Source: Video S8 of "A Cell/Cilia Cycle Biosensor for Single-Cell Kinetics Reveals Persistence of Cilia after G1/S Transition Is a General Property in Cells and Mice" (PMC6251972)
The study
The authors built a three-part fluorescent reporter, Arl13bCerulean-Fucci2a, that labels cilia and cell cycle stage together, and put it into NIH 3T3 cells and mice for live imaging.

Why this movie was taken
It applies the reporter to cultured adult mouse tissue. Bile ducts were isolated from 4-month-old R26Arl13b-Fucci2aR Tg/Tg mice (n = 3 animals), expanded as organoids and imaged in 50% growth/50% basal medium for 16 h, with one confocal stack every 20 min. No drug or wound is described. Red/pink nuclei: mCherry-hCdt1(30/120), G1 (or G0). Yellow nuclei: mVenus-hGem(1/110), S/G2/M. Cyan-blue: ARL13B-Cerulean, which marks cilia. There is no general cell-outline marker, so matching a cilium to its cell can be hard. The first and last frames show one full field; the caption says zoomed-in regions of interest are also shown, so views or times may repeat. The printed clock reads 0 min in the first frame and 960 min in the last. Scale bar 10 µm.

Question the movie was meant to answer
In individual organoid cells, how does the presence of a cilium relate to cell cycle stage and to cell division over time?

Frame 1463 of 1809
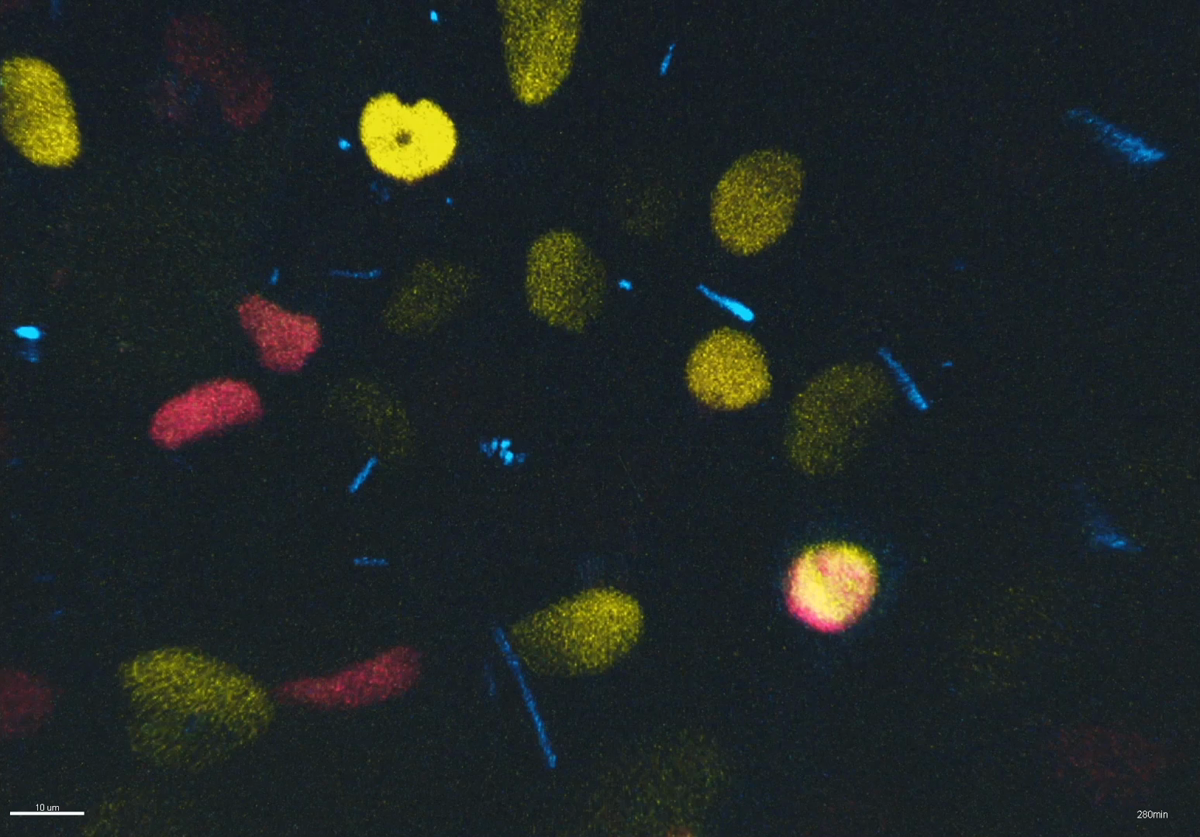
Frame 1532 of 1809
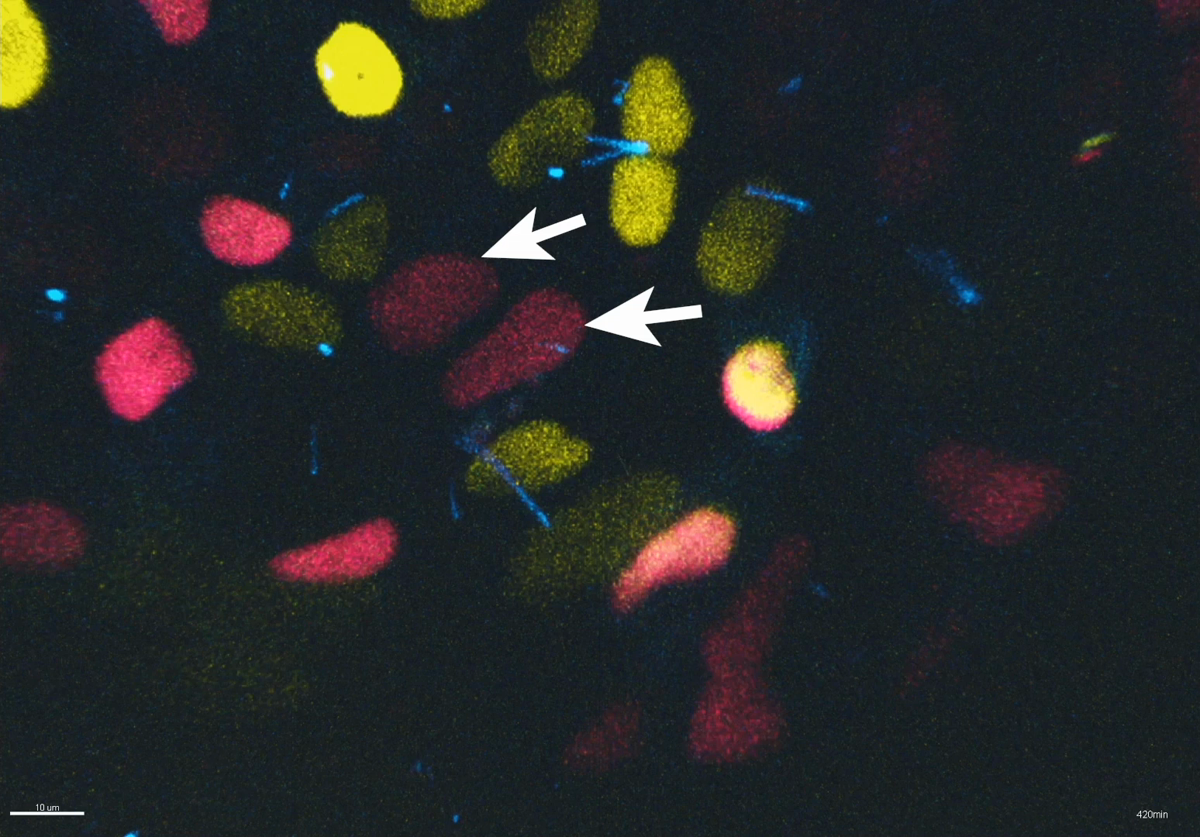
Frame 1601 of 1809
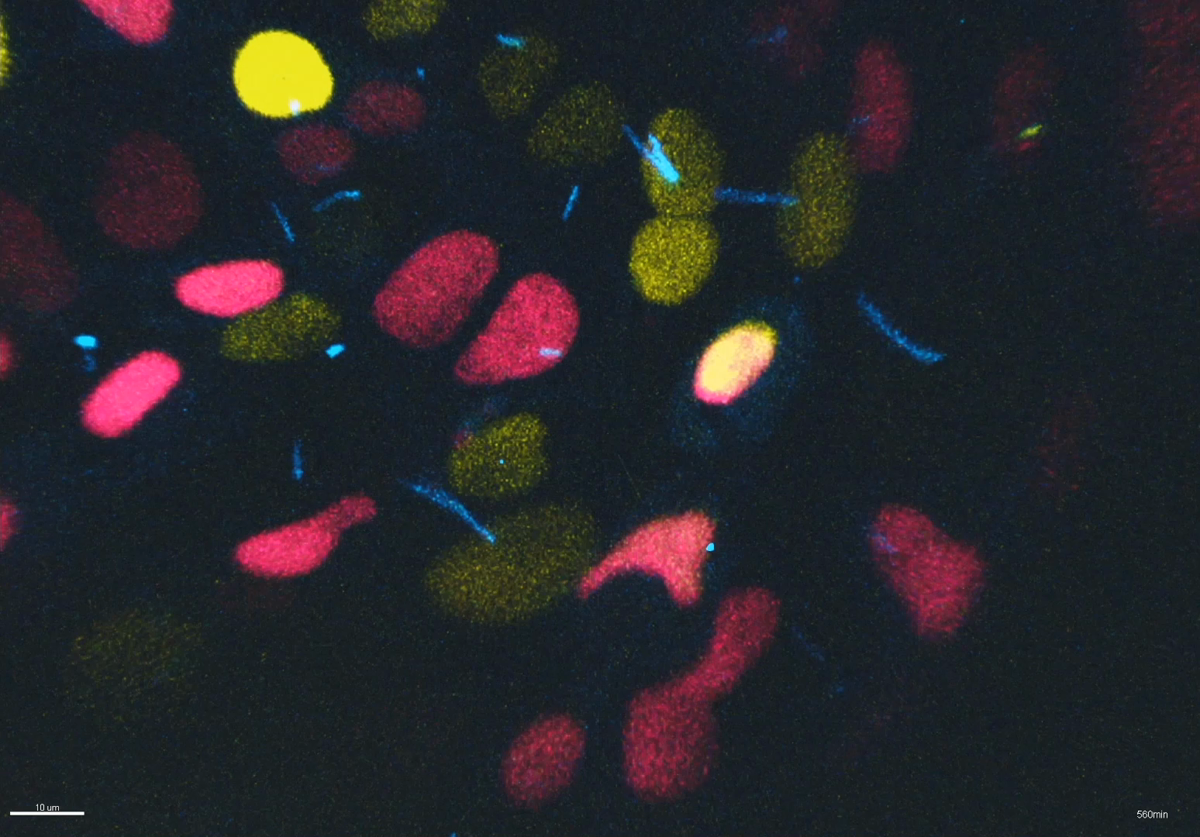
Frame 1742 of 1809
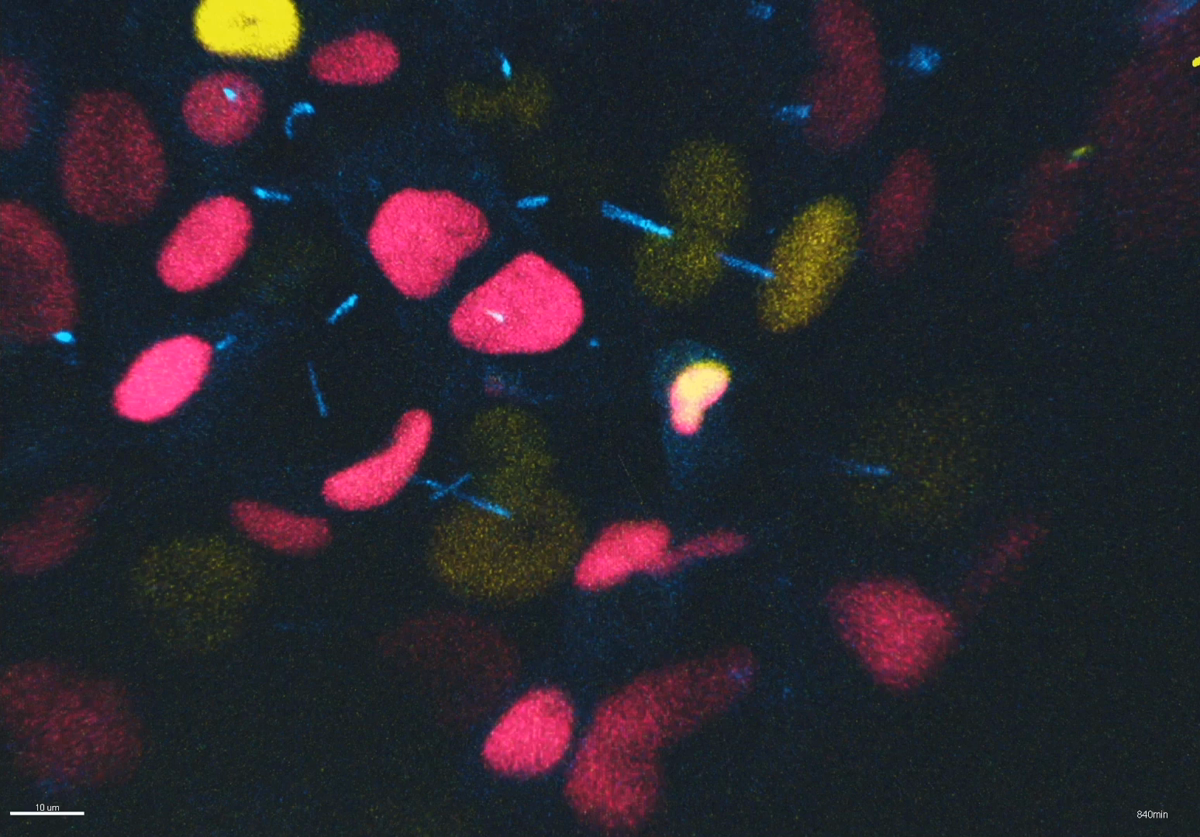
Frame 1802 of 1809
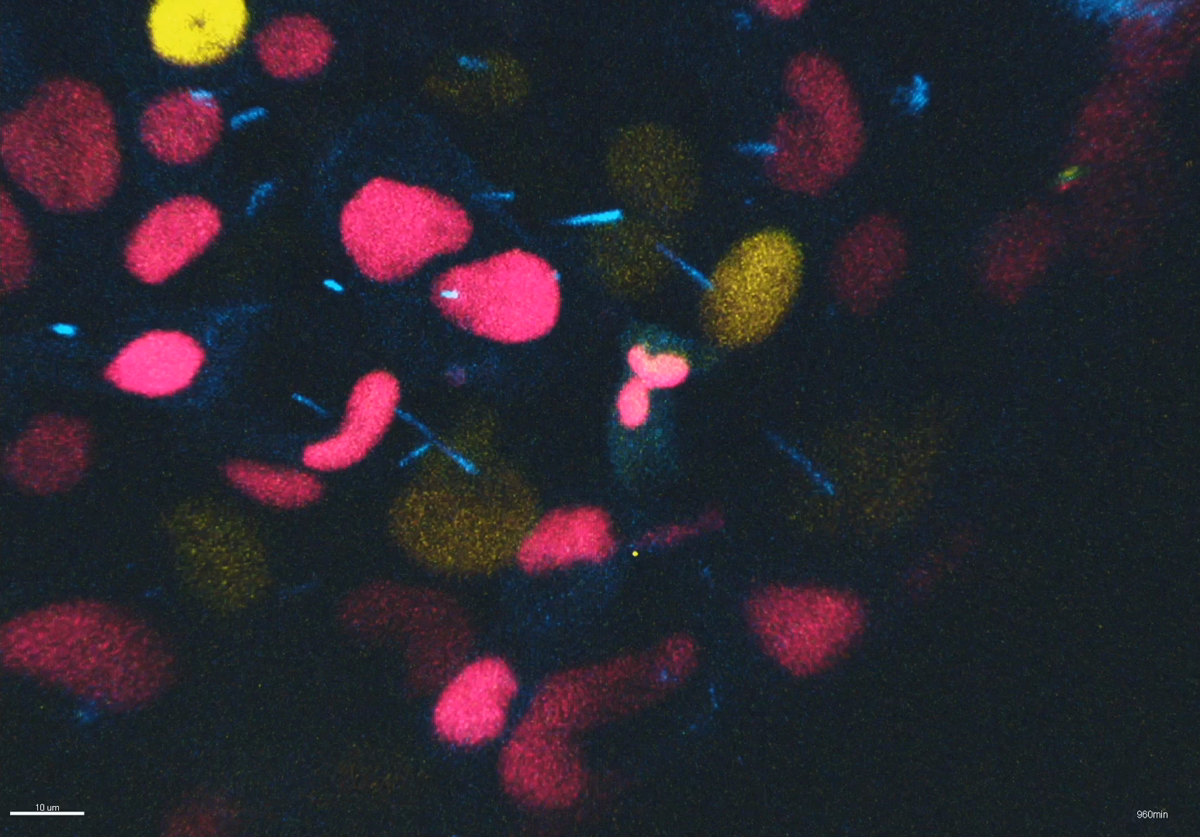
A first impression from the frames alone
Some ciliated S/G2 cells may return to a G1-like state without mitosis. Seen: the larger lower nucleus is hGem-positive early, then slowly gains hCdt1 from about 640-700 min while staying compact; it never spreads or divides, and its rod stays beside it. The right-hand nucleus also gains hCdt1, although its hGem does not clearly fall. Known: G2 cells can activate APC/C-Cdh1 early and leave the cycle without dividing, which in Fucci reads as falling hGem and rising hCdt1 in one intact nucleus. Inference: these cells may be slipping into a 4N, G1-like state or endocycle while keeping a cilium, which would avoid the need to release the centriole for a spindle. An overlapping hCdt1 nucleus or autofluorescence could mimic this, and the right-hand cell is the weaker case.

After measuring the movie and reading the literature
Two undivided organoid nuclei slowly turn two-coloured
In one film of a mouse bile-duct organoid, 2 of 5 measured nuclei carrying the "copying-or-ready-to-divide" colour slowly gained a faint "resting" colour over about six hours without visibly dividing, but neither finished switching, so this does not show a return to a resting state.

The tests that could decide the reader's interpretation (z-stack, DNA content, p21, later fate) cannot be run on this movie, and the one requirement that can be tested, loss of hGem, came out against it. The colour change itself is there.

In the second zoomed view, 2 of 5 measured S/G2 nuclei gain hCdt1 signal during the last six hours. I unmixed the printed colours into yellow (hGem) and pink (hCdt1), 100 being about a bright G1 nucleus. The larger lower nucleus goes from no pink at 440-520 min to 1.8 at 600 and 7.5 at 960. The right nucleus goes from -1.1 at 480 to 10.6 at 960. Yellow leaking into pink is unlikely: a neighbour at yellow 65-78 shows none. At the same yellow level, each nucleus lacks pink early and has it late. The pink fills the yellow outline over a near-zero background. No division is seen.

A return to G1 requires hGem to be destroyed. In the right nucleus yellow rises from about 20 to 62. In the lower one it falls by about a third around 640-720 min, then stays level and ends where it was at 440. Pink ends near a tenth of bright G1 neighbours. Meanwhile other nuclei lose most of their yellow (128 to 8; 50 to 12) with little or no pink, so falling yellow here does not itself signal G1.

My best account, about even odds, is partial hCdt1 build-up in a long or stalled S/G2; low Skp2/CDK activity or stress is untested inference. The main rival is depth: the field dims and recovers. Two findings keep it alive: the yellow pair shows slight pink at the very end, where signal is weakest and two segmentations disagree, and the frames are display-scaled and two-dimensional. Cilium ownership is inferred from closeness.

It was found in 0 of 2 testable 3T3 movies; the search found normal G1/S changes but was not validated for weak red, and 21 of 37 looser candidates were not inspected. Both views here are one recording; a possible third nucleus is unmeasured.

The source passages and figures I read report ciliated S/G2 organoid cells, cilium loss before mitosis and uneven re-ciliation, not this; Figure S7H shows the same field beforehand. The nearest opened paper shows complete, undivided green-to-red conversion with 4C DNA after etoposide; mitotic bypass after G2 damage is also known. What is left is a partial, drug-free, two-nucleus variant beside a rod.

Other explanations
1) Return to 4N G1 / mitosis skipping / endocycle: about 10% for LL, under 5% for RH. For: no division seen, red rises, LL hGem falls about a third around 640-720 min. Against: LL hGem then stays level for 4 h and ends near its 440-min value; RH hGem rises; red stays about a tenth of bright G1 nuclei. DNA content and fate untested.
2) Depth, focus or channel-gain change revealing red already present: about 25%. For: the field dims at 40-200 min and later brightens; G1 nuclei brighten too; PL/PU show slight red at the very end. Against: at matched hGem, M goes from about 0 to 7-8; ring background is flat; PL keeps M about 0 while V is 55-78. A wavelength-dependent depth effect is not excluded.
3) Overlapping hCdt1 nucleus, or scatter from the bright red neighbour of LL: about 8%. Against: red fills and follows the yellow outline; RH has no touching red nucleus at the end. No z-stack to settle it.
4) Yellow bleed-through, LUT nonlinearity or autofluorescence: about 3%. Against: PL at higher V has no M, and the unmixing error at high V is negative.
5) Dying cell: low. Another bright double-positive nucleus in the field shrinks and fragments; LL and RH do not.
6) Slow G1/S transition: rejected, the order is reversed; the true G1/S cells here go red to double to yellow at 180-280 min.

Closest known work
Nearest opened: PMC3277280 (passages): NMuMG/Fucci2 nuclei go yellowish green to red without division after etoposide, with 4C DNA. Same: red appears in one nucleus without mitosis. Differs: drug-treated, complete conversion, 4C proved, no cilia.
PMC12316910 (opened in passages): G2 DNA damage causes mitotic bypass and 4N G1 arrest in RPE1 FUCCI cells via p21 and APC/C-Cdh1. Differs: damage-induced, complete return to G1, no organoid or cilia data.
PMC5418196 (abstract only): cell-cycle exit from G2 after damage.
PMC5364389 (abstract only): natural S-phase damage raises p21 in G2.
PMC4977570 (abstract opening only): FUCCI used to isolate senescent cells; not opened further.
PMC6251972 (source, passages): ciliated S/G2 organoid cells, no double-positive gain.
Left as new: only a partial red gain in two hGem+ nuclei of a drug-free biliary organoid with a rod beside them.

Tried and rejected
First automated tracking in 3T3 movies gave too few tracks to count; rerun with looser linking and a positive control. Watershed on LL was unstable because it touches LU and lies beside a bright red cell, so fixed discs, placed by hand, were used. The red1 control failed in segmentation and was not used. The adjacent yellow pair (PU/PL): red until about 160 min, G1/S at 180-280 min, then most hGem lost without visible division and with little red (M 1-2 when V is only 8-12; PU disagrees between segmentations). This hGem loss is larger than in either named nucleus, but depth change cannot be excluded. Literature searches found no close cilium/polyploidy precedent.

